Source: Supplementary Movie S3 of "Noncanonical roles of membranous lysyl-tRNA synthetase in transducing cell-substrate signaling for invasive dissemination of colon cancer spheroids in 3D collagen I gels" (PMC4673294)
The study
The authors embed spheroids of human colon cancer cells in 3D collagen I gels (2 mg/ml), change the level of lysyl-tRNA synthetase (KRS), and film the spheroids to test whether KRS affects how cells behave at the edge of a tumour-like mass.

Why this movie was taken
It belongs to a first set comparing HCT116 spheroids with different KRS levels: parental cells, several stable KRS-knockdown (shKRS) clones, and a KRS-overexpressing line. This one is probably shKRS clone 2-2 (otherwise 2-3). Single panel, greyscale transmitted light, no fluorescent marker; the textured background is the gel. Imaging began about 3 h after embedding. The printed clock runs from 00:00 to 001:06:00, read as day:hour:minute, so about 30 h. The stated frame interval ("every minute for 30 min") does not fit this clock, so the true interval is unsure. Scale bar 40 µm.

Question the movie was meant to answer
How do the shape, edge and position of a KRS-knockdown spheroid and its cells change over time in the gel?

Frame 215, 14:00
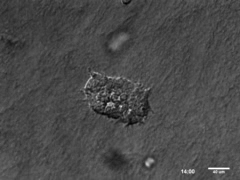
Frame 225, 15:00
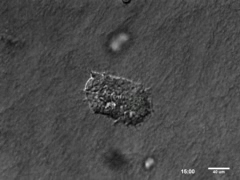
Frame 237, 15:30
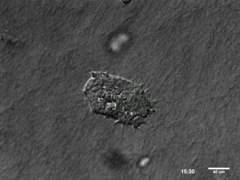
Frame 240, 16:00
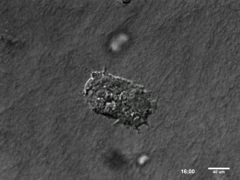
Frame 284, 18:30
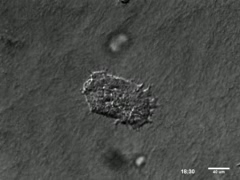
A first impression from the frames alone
Edge cells repeatedly rebuild a protrusion at one fixed site on the lower margin. From about 13:30 a slanted spike stands at nearly the same place relative to the gel (within roughly 5 µm by eye) in most images for over 10 h. It shrinks to a stub around 19:30-20:00, regrows by 20:30, curves by 22:00, multiplies around 23:30, and briefly leads a broader cell-body extension at 25:30, while spikes elsewhere turn over. The notes treat these events mostly one by one. Together they suggest a site memory: a stable integrin adhesion, a locally bundled collagen fibre that guides each new protrusion, or one persistently protrusive cell. In other systems, protrusions do reuse remodelled matrix tracks. Half-hourly images cannot separate one lasting grip from repeated rebuilding.

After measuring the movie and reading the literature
A fixed spike whose outer part comes and goes
In one knockdown tumour spheroid, a small spike on the lower edge keeps to one spot in the gel for about 16 hours; its outer part is lost in 5 of 32 images and returns in place three times, and whether its base is ever lost could not be settled.

First, what could not be tested: no adhesion, actin or collagen channel exists, images are half an hour apart, and no site-specific shuffle test was run. Mechanism, and brief loss of the spike between images, are therefore open.

The movie matches the clone 2-2 row of Fig. 1A. It holds about one distinct image per half hour, repeated seven or eight times. I removed sub-pixel drift and followed one site on one spheroid.

The fixed site is real. In 30 of 30 images from frame 224 the base stays within about 5 um, SD 1.2 um, and kymographs show a near-continuous line from frame 208.

Repeated rebuilding is partly supported. Five to seven pixels along the axis, contrast exceeds empty gel in 27 of 32 images from frame 208 and in 1 of 25 before it. It drops out at frames 301, 394, 409, 440 and 448, and returns in place three times. So the outer part does regrow at the same site. Whether the base is ever lost is unsettled. Closer in, contrast passes in 32 of 32 images, but also in 10 of 11 images just before the spike, so edge contrast contaminates it. At frame 216 the near-base peak is off-site, and late base contrast overlaps the early streak. Profile correlation falls to 0.05-0.27 at ten hours.

The site is not exceptional. Rim features generally persist above shuffled controls, many more than this one, and 13-32% of the contour scores as high for presence. The neighbouring margin is nearly stationary and base position moderately follows it at four of five columns. No memory is needed to keep a spike in place on a stalled edge.

A fibre cue is possible. A slanted streak is present before the spike, but halo inflates it, it is weak farther out, and the gel shares its slant.

By eye, long-lasting spikes at fixed places appear in 2 of 4 other movies, clones 5-4 and 2-1; clone 2-3 spikes turn over and the parental movie cannot be judged. No link to KRS level is shown.

The source passages read call knockdown spheroids static and do not treat spike lifetime; Figs 2-6 and g001b were not opened. Published work ties protrusion persistence to adhesion lifetime and fibre orientation. I favour a long-lived spike or corner on a stalled rim with a fluctuating outer part, about 55%, against full rebuilding at about 30%.

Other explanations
(a) Full loss and rebuilding at one site, about 0.3. For: outer part lost and regrown in place three times, weak f216, half-hourly sampling. Against: near-continuous kymograph line; no image shows clear absence of the base in every measure. (b) Pre-existing collagen fibre as a contributing guide, about 0.25, compatible with either. For: a slanted streak at the site from the first images that stays while the margin moves; high line response. Against: the response peak lies inside the body mask, so edge halo inflates it; contrast beyond 5 px is below gel level in 24 of 25 early images; the gel shares the slant through DIC shear. It may be residue of an earlier protrusion. No collagen channel exists, so this is untested. (c) Fixed merely because margin and cell corner are fixed, about 0.45, overlapping the best explanation: edge SD 0.3-0.9 px, r 0.39-0.56 but 0.09 at one column. (d) Drift, focus or duplicate frames, below 0.05. (e) Chance recurrence, about 0.05 to 0.1: rim-wide shuffle test is against it, but the site was picked after viewing and has no site-specific shuffle test.

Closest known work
Nearest opened: PMC5662575, individual protrusions follow local fibres and persist according to adhesion lifetime; same principle, but HT-1080 on PCL fibres with paxillin imaging over minutes. Left as new: only one unlabelled description of a spike site kept about 16 h on a KRS-knockdown spheroid rim, mechanism untested. PMC4589685 (opened): fibre alignment directs protrusions in 3D collagen; at 1 mg/ml orientation is kept over 12 h; single cells. PMC8956187 (opened): cell-made fibre alignment reinforces migration persistence, including from spheroids in collagen. PMC8257581 (opened): footprints bias MDCK cells to visited ground on micropatterns; cell trajectories, not a protrusion. PMC10605924 (not opened, listing only): long prehensile protrusions from spheroids. Searches were few and title/abstract only.

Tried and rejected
The 3-5 px contrast as proof of unbroken presence: rejected, since 10 of 11 pre-spike images from f115 also pass. Cross-movie lag correlation without background subtraction: static gel texture gives high values. Early-streak filter response as proof of a fibre: edge halo and common slant. Bright-site list: did not pick out the target site, and one listed spot at (152,93) is a subtraction artefact of a dark particle.

